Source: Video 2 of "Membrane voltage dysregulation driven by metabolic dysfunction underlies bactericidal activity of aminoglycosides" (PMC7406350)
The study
The authors use live single-cell fluorescence microscopy of Escherichia coli to examine how membrane voltage and calcium behave during exposure to aminoglycoside antibiotics such as kanamycin, and how this relates to cell survival.

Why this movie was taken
It is the no-drug control for a matching movie of kanamycin-treated cells. The E. coli carry a plasmid constitutively expressing GCaMP6f (calcium sensor, brighter when calcium rises) fused to mScarlet (a spectrally separate control protein). Cells lie under an agarose pad of glucose minimal medium, with no kanamycin added. There is a single greyscale panel, taken with 488 nm excitation, so presumably the GCaMP6f signal; 40x air objective, sCMOS camera. Images were taken once per minute for 16 h; the printed clock (HH:MM) runs from 00:00 to 15:55, which over 192 frames means about 5 min per movie frame. Uneven illumination, XY drift and background have been corrected. No scale bar is given.

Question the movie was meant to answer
Without antibiotic, how do the cells and their calcium-sensor fluorescence behave over about 16 h under these imaging conditions?

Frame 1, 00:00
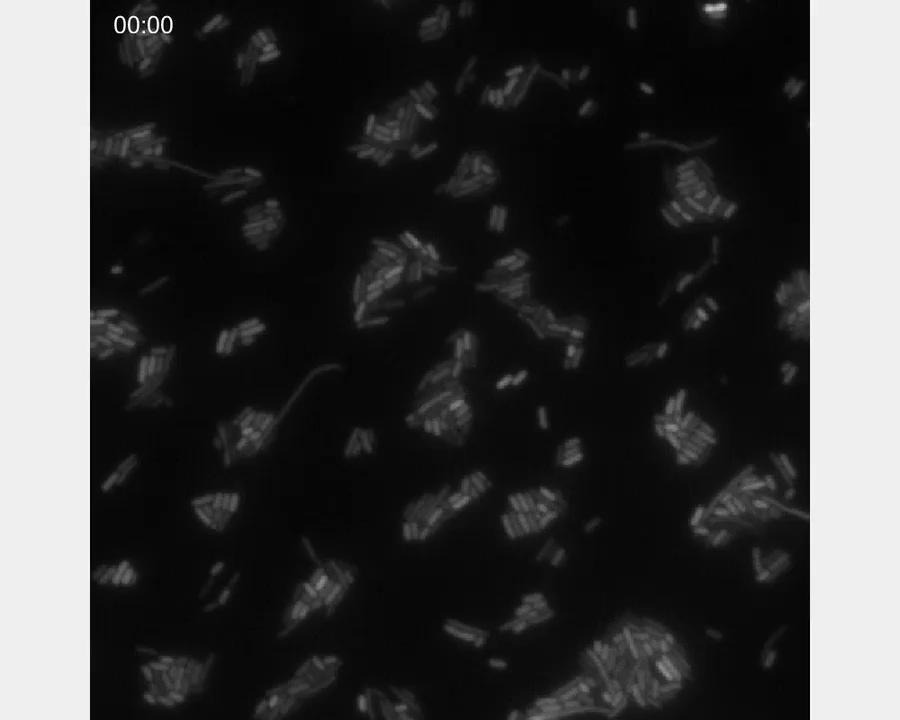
These E. coli keep cytoplasmic free calcium low, about 100 nM in other work, by exporting it against a steep inward gradient, helped by a membrane voltage that respiration and the proton gradient sustain. GCaMP6f reports that calcium: when its calmodulin domain binds calcium, its fluorophore brightens. Because the plasmid expresses it constitutively, each cell's signal also depends on how much sensor it carries, and without the mScarlet channel shown here the two cannot be separated. Aminoglycosides are thought to disturb voltage and calcium; this control asks what the cells do on glucose minimal medium under the same repeated illumination but without drug.

At the start the population already appears to have been growing on the pad: most cells lie in microcolonies, packed side by side as daughters do after successive divisions with little room to move, alongside singles and pairs. A few long, thin filaments trail from colonies, cells that have elongated without completing division, perhaps through stress or a septation fault. Most cells hold a dim, fairly even cytoplasmic signal, consistent with low resting calcium, while some neighbours are several-fold brighter. That spread could reflect plasmid copy number, sensor level or brief calcium transients; a single frame cannot tell which.

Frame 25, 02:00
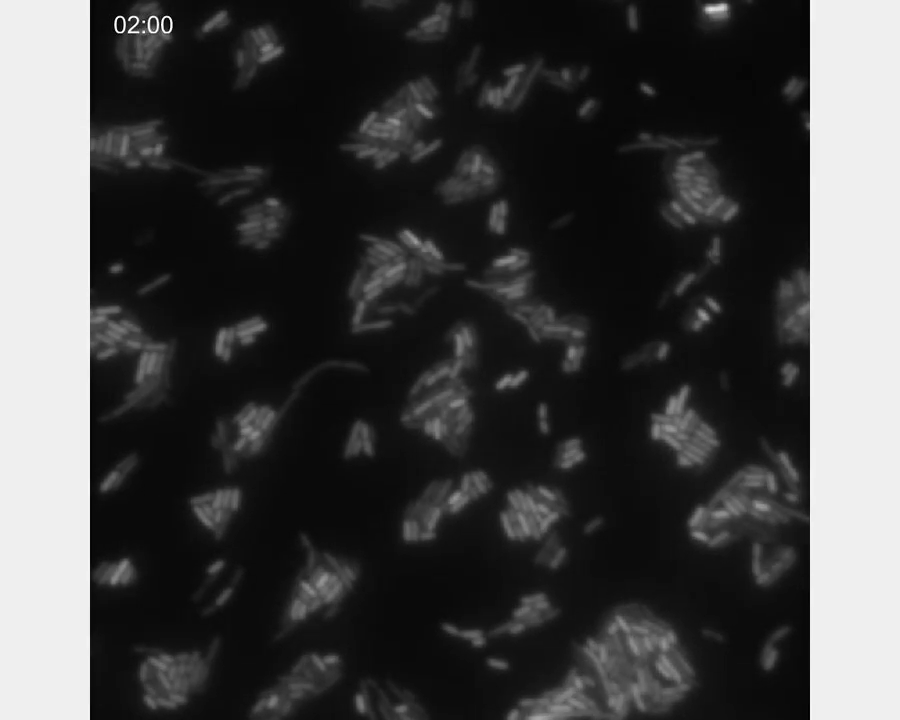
The cells are alive and growing without drug, but slowly and unevenly. Over two hours the area covered rises by only about a fifth. Larger microcolonies widen as elongating rods push their neighbours outward, and one near the left edge spreads until it abuts the colony beside it. The long filament curving from a central-left colony reaches farther out, so it is probably still adding wall along its length, though growth at its base could also push it. Many singles and small clusters barely change. That is slow even for glucose minimal medium, perhaps because of temperature, adaptation to the pad or repeated illumination.

GCaMP6f brightens gradually in most colonies, with no population-wide flash. Probably sensor is accumulating faster than growth dilutes it, although a slow rise in resting calcium would look similar. A few single cells do change abruptly. One rod in the upper-central colony brightens within 5 min at 00:50 and stays bright, and a lone dim rod near the left edge flickers about twofold or more between frames while its neighbours stay steady. Sensor content cannot change and reverse that fast, so calcium transients are the likelier cause of the flicker, although brief tilting or defocus could contribute. Many bright cells, including the pair at the top edge, stay bright throughout, favouring differences in sensor level there.

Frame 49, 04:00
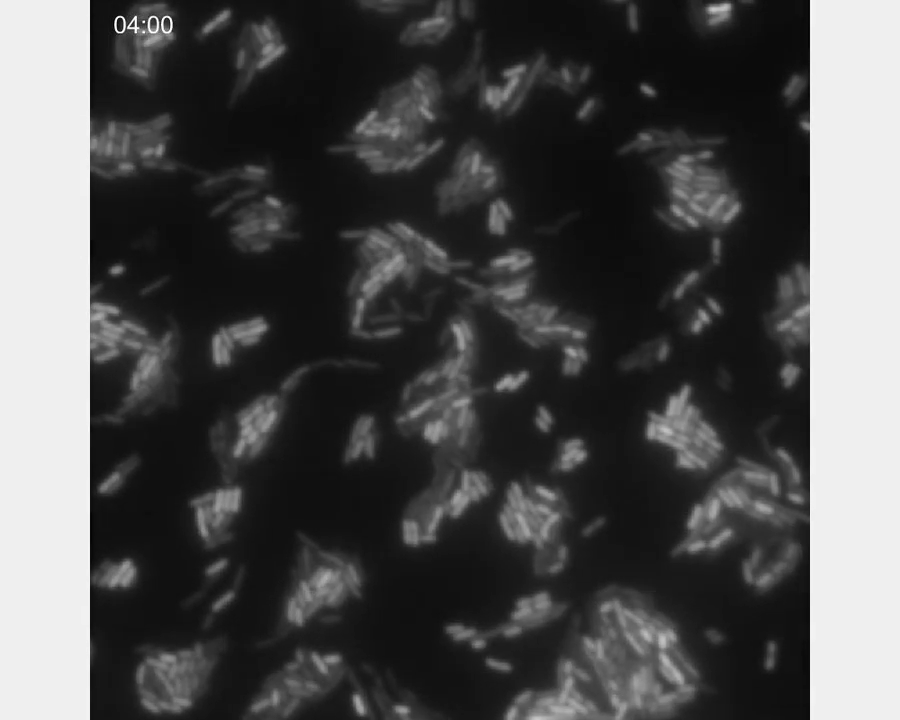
Growth is now visibly split. The dim cells do most of the expanding, while many bright cells hardly elongate. Dim rods and thin filaments fan out from the big lower colony and the left-edge colonies, and they now bridge the gap between the two central colonies, whereas bright pairs and compact clusters keep nearly the same outline. Cells on newly taken ground are only about 60% as bright as those on ground already held.

The simplest explanation is dilution: with constitutive expression, slow growers accumulate GCaMP6f and fast growers dilute it. This supports sensor content as a major source of the earlier brightness spread, though calcium differences are not excluded. The compact right-hand colony fits, brightening gradually while adding under a tenth in area. Why some cells slow is unclear; light stress, plasmid burden or delayed adaptation are possible.

A small end-to-end pair right of centre swings partly side by side by 02:20, probably daughters slipping past each other after separating. Two single cells change abruptly. A long, curved cell right of the big lower colony vanishes within 5 min at 02:40, by lysis or by leaving the focal plane, while the bright rod beside it remains. A cell at the base of the central-left filament brightens within 5 min at 03:50 and keeps brightening, which could be calcium. No abrupt, population-wide calcium rise appears.

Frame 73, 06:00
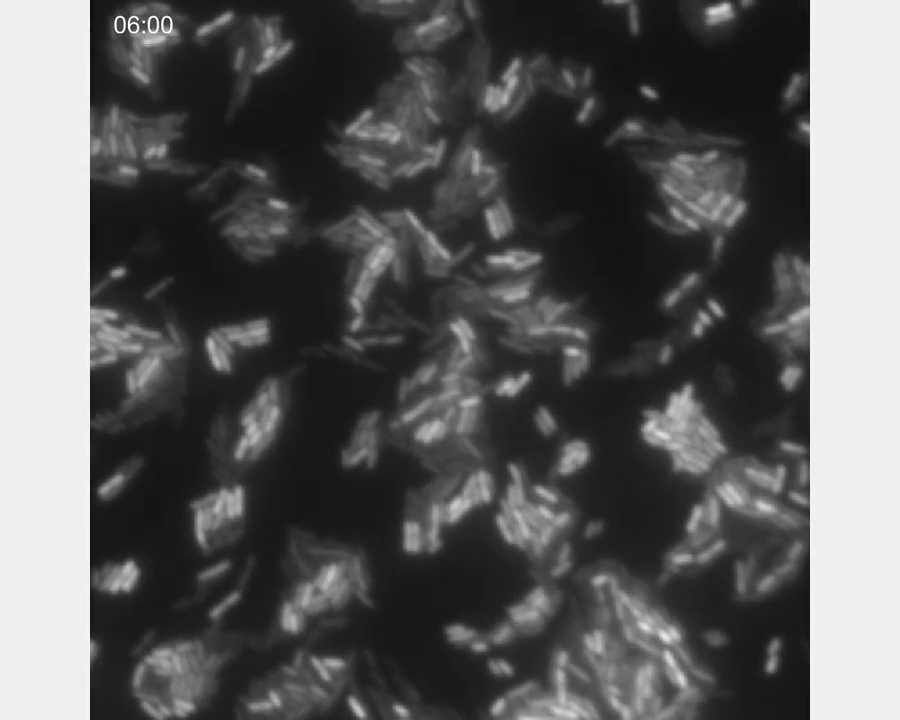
The dim, growing cells are now filling the spaces between colonies, while bright, slow cells become islands among their relatives. Faint rods extend from the big lower colony's margin and the central colonies, and a very dim group right of centre lengthens into a streak. Bright cells enlarge less: the small pair right of centre lengthens by only about a tenth. This fits dilution of GCaMP6f by growth, with brightness tracking division history at least as much as calcium. The compact right-hand colony brightens further and widens by nearly a fifth, somewhat less than the population as a whole; its cell borders blur, perhaps because cells are starting to overlap in depth.

The long filament at centre-left loses its link to its colony abruptly. The bright cell at its base, already about twice as bright as the rest, brightens further until 04:30 and is gone by 04:35, leaving a gap and a faint stub. A vanished outline points to lysis or release from the focal plane more than to falling calcium alone, which should leave a dim cell in place. The outer part persists as a kinked chain that by 06:00 looks like several overlapping rods, so it had probably already divided into shorter cells, suggesting delayed rather than lost septation.

No lasting, population-wide calcium jump appears. One bright rod in a central cluster flashes for about 10 min at 04:55, so single-cell transients probably occur.

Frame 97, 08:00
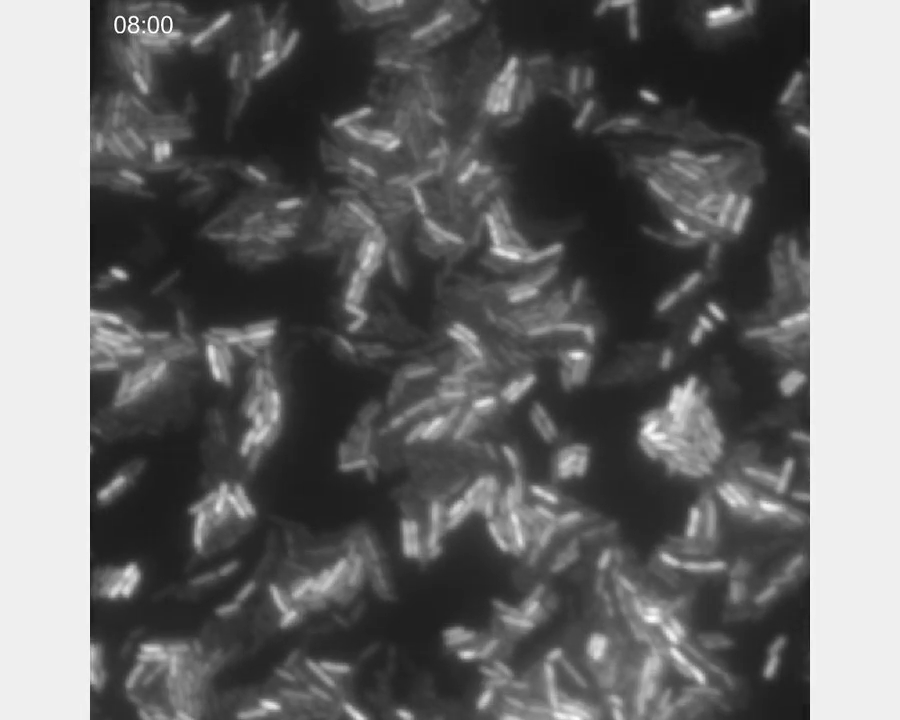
The fast-growing, dim lineages are now joining the separate colonies into a continuous sheet, while many slow, bright cells are largely carried along. The central colonies merge from the top edge downward, and the big lower colony meets the cluster above and to its left. As dim relatives elongate between them, bright rods once grouped in the upper-central colony become separated and reoriented. Elongating rods push on neighbours held under the pad, so this is probably displacement by growth rather than swimming.

Slow growth is not a fixed state. The small pair between the central and compact right-hand colonies, slow until now, lengthens by about half in these two hours and dims slightly as it does so, which is what dilution of GCaMP6f predicts. The brighter cluster beside it enlarges by about a quarter in the same open space, so the delay more likely comes from a cell-intrinsic state, such as late adaptation or plasmid burden, than from crowding. The very dim group right of centre broadens into a patch.

The compact colony widens by about a quarter and brightens, especially along its left side, where stacked cells or more sensor could contribute as well as calcium. A short rod left of the big lower colony brightens abruptly at 07:00 and dims again by about 07:25, a possible calcium transient. No synchronous calcium rise appears.

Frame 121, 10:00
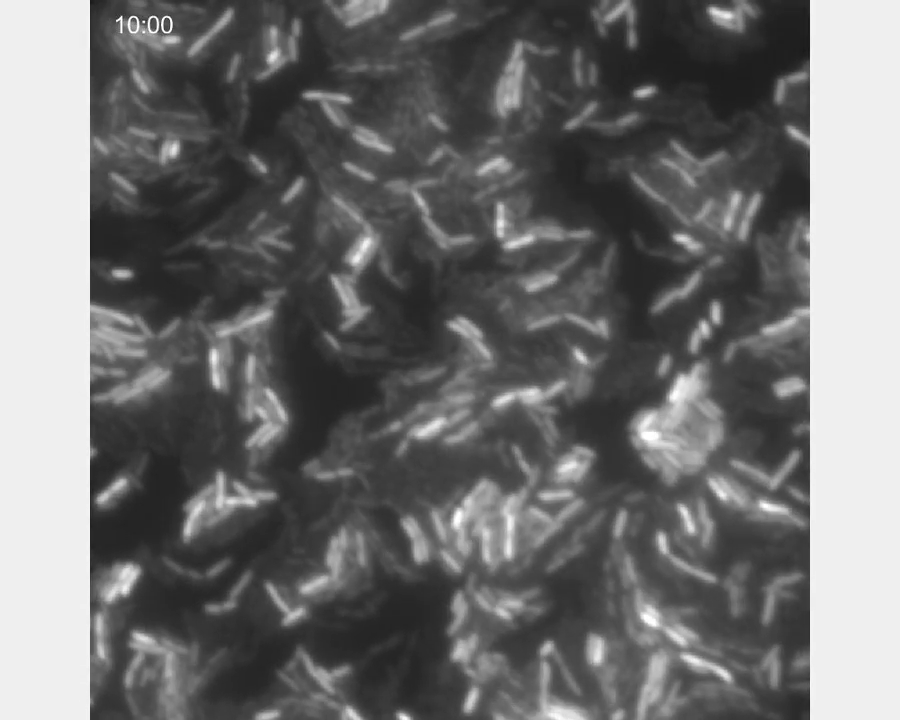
The dim lineages are closing most of the remaining gaps. Cells push one another along fastest in this interval: around 09:00 they shift more than one and a half times as far in 20 min as at 06:00, as expected when a growing, increasingly connected population keeps dividing. The big lower colony pushes up toward the compact right-hand colony, and faint cells narrow the dark gap in the upper centre. Bright rods are spread apart and turned by this growth: the long rod below the compact colony swings from nearly horizontal to oblique, bending at its upper end, without clearly lengthening. Bright cells thus become a smaller share of the population, which still fits GCaMP6f dilution. The small pair left of the compact colony has become several dimmer, staggered cells.

The compact colony widens by about a fifth, and a smooth, bright band without visible cell borders develops from its upper tip into its middle. Its cells are probably stacking; in other E. coli colonies under agarose, growth pushes cells into a second layer, and the visible spread then slows although growth continues [PMC4208374]. Some of its growth may therefore be hidden in depth, and stacking alone could brighten it.

No synchronous calcium rise appears, and the sheet's continued expansion argues against broad light damage.

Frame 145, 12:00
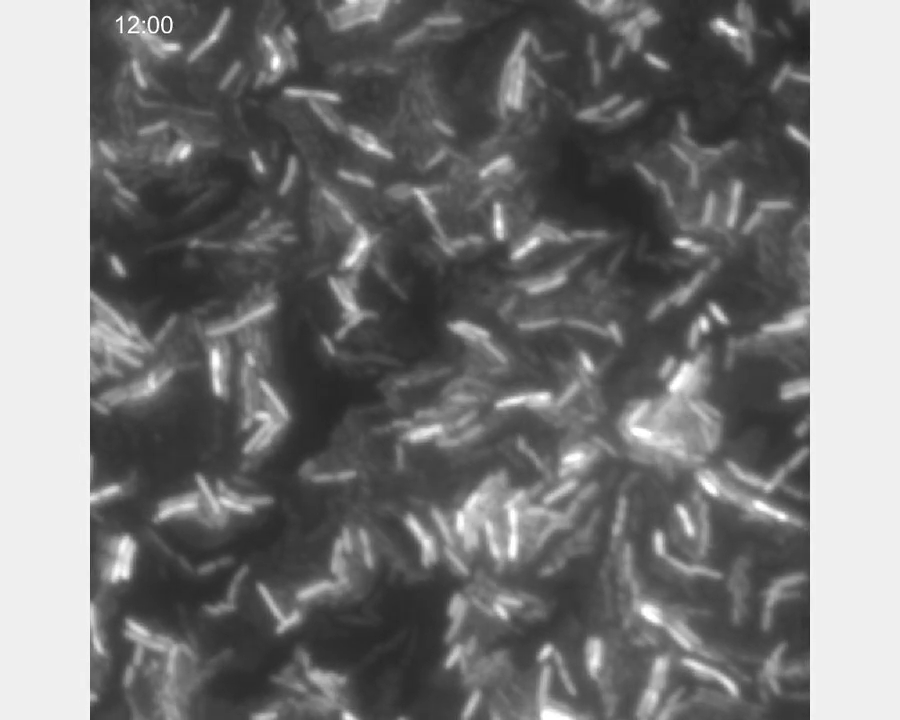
The growing population comes to an abrupt, field-wide stop. Until about 11:00 the dim lineages keep advancing: the central sheet and the big lower colony close the gap around the compact right-hand colony, whose rounded base flattens into a wedge, probably squeezed from below. Then, between about 11:00 and 11:30, movement falls to less than half in nearly every part of the field at once, and it stays low to 12:00.

Cells bordering the open gaps at centre-left and upper right of centre stop along with those deep in the sheet, so crowding alone is an unlikely cause. A limit shared by all cells fits better, such as glucose or oxygen running out, or a change in temperature; E. coli in batch culture can stop growing within minutes when glucose is exhausted. Cumulative light stress is possible but would probably take hold less uniformly. Growth into a second layer could continue unseen, and the compact colony's smooth, bright interior persists, still consistent with stacked cells.

Before the stop, bright rods are still turned passively: a short one near the left edge swings from horizontal to steep between about 10:10 and 11:00 without clearly lengthening. The overall GCaMP6f signal keeps climbing slowly at the same pace through the stop, so no synchronous calcium rise accompanies it.

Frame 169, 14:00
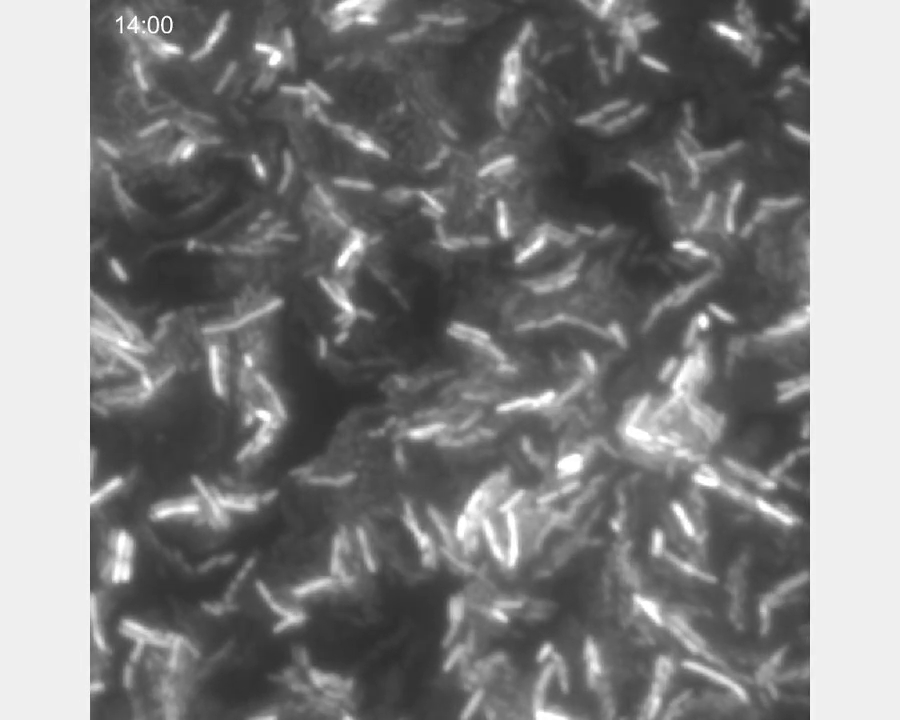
The population stays at a near standstill. Over two hours the sheet gains little ground, and the dark gaps at centre-left and upper right of centre stay open. Cells bordering free space should still be able to spread, so their failure to resume argues against crowding as the main brake and favours a lasting shortage of glucose or oxygen, or cumulative light stress. Growth into depth, or very dim cells in the gaps, could still be missed.

Small local rearrangements continue. In the compact colony, the smooth interior gradually resolves into separate bright rods, especially along its lower-left edge, so stacked cells are probably shifting or settling relative to the focal plane. The bright cells just left of it draw into a shorter, brighter spot over the first hour, then hold. They may be tilting upward or overlapping; a sustained calcium rise in these few cells is also possible without mScarlet to check. A dim, round body in the upper left of the sheet disappears within 5 min at 13:20, perhaps a damaged cell lysing or one leaving the focal plane.

Elsewhere bright rods stay bright and gain a few percent, as expected if some sensor is still made but no longer diluted. No synchronous calcium rise accompanies the standstill.

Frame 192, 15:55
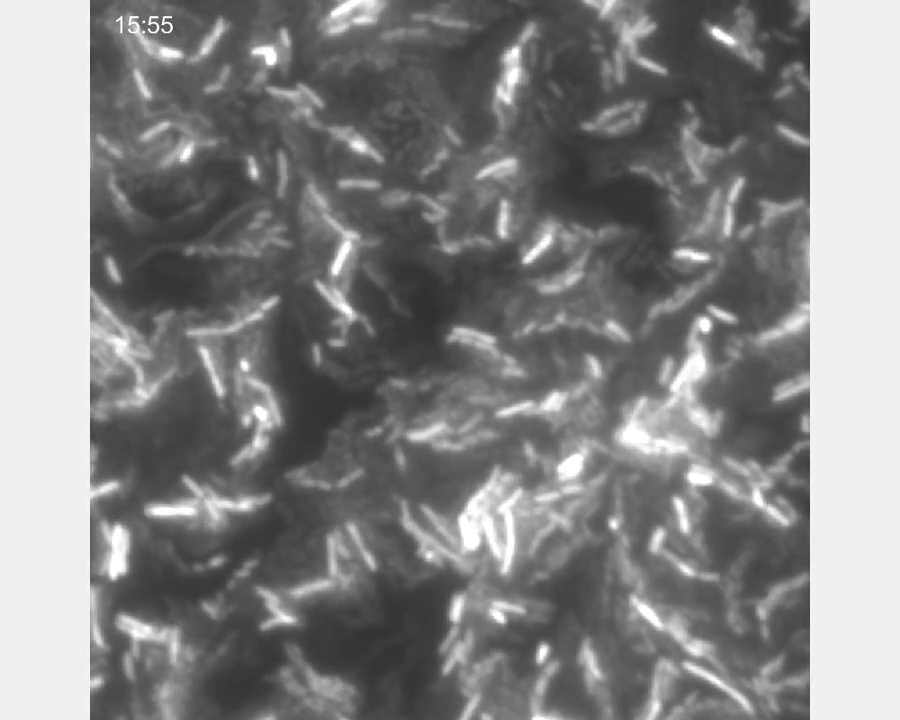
Without drug, the population ends the 16 h nearly stationary. The sheet barely advances and the gaps at centre-left and upper right of centre stay open, still favouring a lasting shortage of glucose or oxygen, or cumulative light stress, over crowding alone.

Some cells now change in shape or disappear. The dim, arched filament above and to the left of the compact right-hand colony goes from a smooth line to a beaded chain, starting at one end by about 15:00. It may be dividing into short cells, as E. coli can when growth slows; uneven cytoplasm or overlapping cells could look similar. Rods beside the centre-left gap give way to small, bright, round bodies, perhaps cells rounding up or tilting on end. In the big lower colony one rod vanishes almost completely within 5 min at 14:15, more like lysis or a cell leaving the focal plane than a calcium change.

The compact colony's signal concentrates in its lower-left corner and upper neck. In the cluster above and left of the big lower colony, a smooth bright patch resolves into distinct rods, probably as stacked cells shift; local calcium changes remain possible without mScarlet.

Most bright rods persist with no synchronous rise. Over 16 h, the GCaMP6f signal has mainly tracked growth and probably sensor content, with occasional abrupt changes in single cells.

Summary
Without kanamycin, E. coli grow into a crowded, uneven sheet. GCaMP6f brightens when it binds calcium, but each cell's signal also depends on how much constitutively expressed sensor it holds. At 00:00 most cells form separate, dim microcolonies. By 04:00 growth is split: dim rods and filaments spread between colonies, while brighter cells enlarge little. The simplest explanation is that fast growth dilutes the sensor and slow growth concentrates it, although calcium may contribute. From 06:00 to 10:00 the dim lineages join colonies into a sheet, and their elongation probably pushes bright rods apart and turns them. Some slow cells catch up and dim slightly as they do. By about 11:00 the sheet reaches the compact right-hand colony, whose cells were probably already stacking. Between about 11:00 and 11:30 movement falls abruptly across the field and stays low to 15:55, although gaps remain. A shared limit such as glucose or oxygen fits this better than crowding. A few single cells flicker, brighten abruptly or vanish, but no synchronous calcium rise appears.

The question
The movie answers this partly. It shows clearly that untreated cells keep growing for about 11 h under this imaging: separate colonies at 00:00 spread by 04:00, merge by 08:00 and cover most of the field by 11:00, then nearly stop together by 11:30. Fluorescence rises gradually and unevenly, without an abrupt, population-wide flash, even when growth stops. Many bright cells stay bright, favouring retained sensor over brief transients, but a minority change within 5–30 min. In the matching kanamycin movie such abrupt single-cell brightenings are many times more frequent and the colonies hardly expand, so this control mainly shows growth with rare transients. Calcium itself is not settled: mScarlet is not shown, stacked cells add signal, and 5-min frames could miss short spikes. Viability at the end is not tested.

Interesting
1. Dim lineages outgrow bright ones (04:00–11:00). Growth may dilute sensor, or plasmid loss or low copy number may relieve a burden and speed growth. The association is fairly clear; its direction is not. One slow pair lengthened by half from 06:00 to 08:00 and dimmed slightly, which favours dilution. Track lineages with GCaMP6f/mScarlet ratios, measure plasmid copy number and compare a chromosomal sensor.

2. Single cells change abruptly. A lone rod near the left edge flickers from the first hour; the cell at the base of the centre-left filament brightens at 03:50 and is gone by 04:35; other cells vanish at 02:40, 13:20 and 14:15. Calcium transients, and lysis preceded in one case by a calcium rise, are possible; confidence is low to moderate because tilting or leaving the focal plane could mimic them. Image faster, with mScarlet and a dye for membrane damage.

3. Expansion stops across the field within about half an hour (11:00–11:30) while gaps remain open. Exhausted glucose or oxygen, a temperature change or light stress could do this. The stop is clear, its cause uncertain, and growth in depth could be hidden. Compare unilluminated pads, richer glucose or perfusion, log temperature, and count cells in z-stacks.

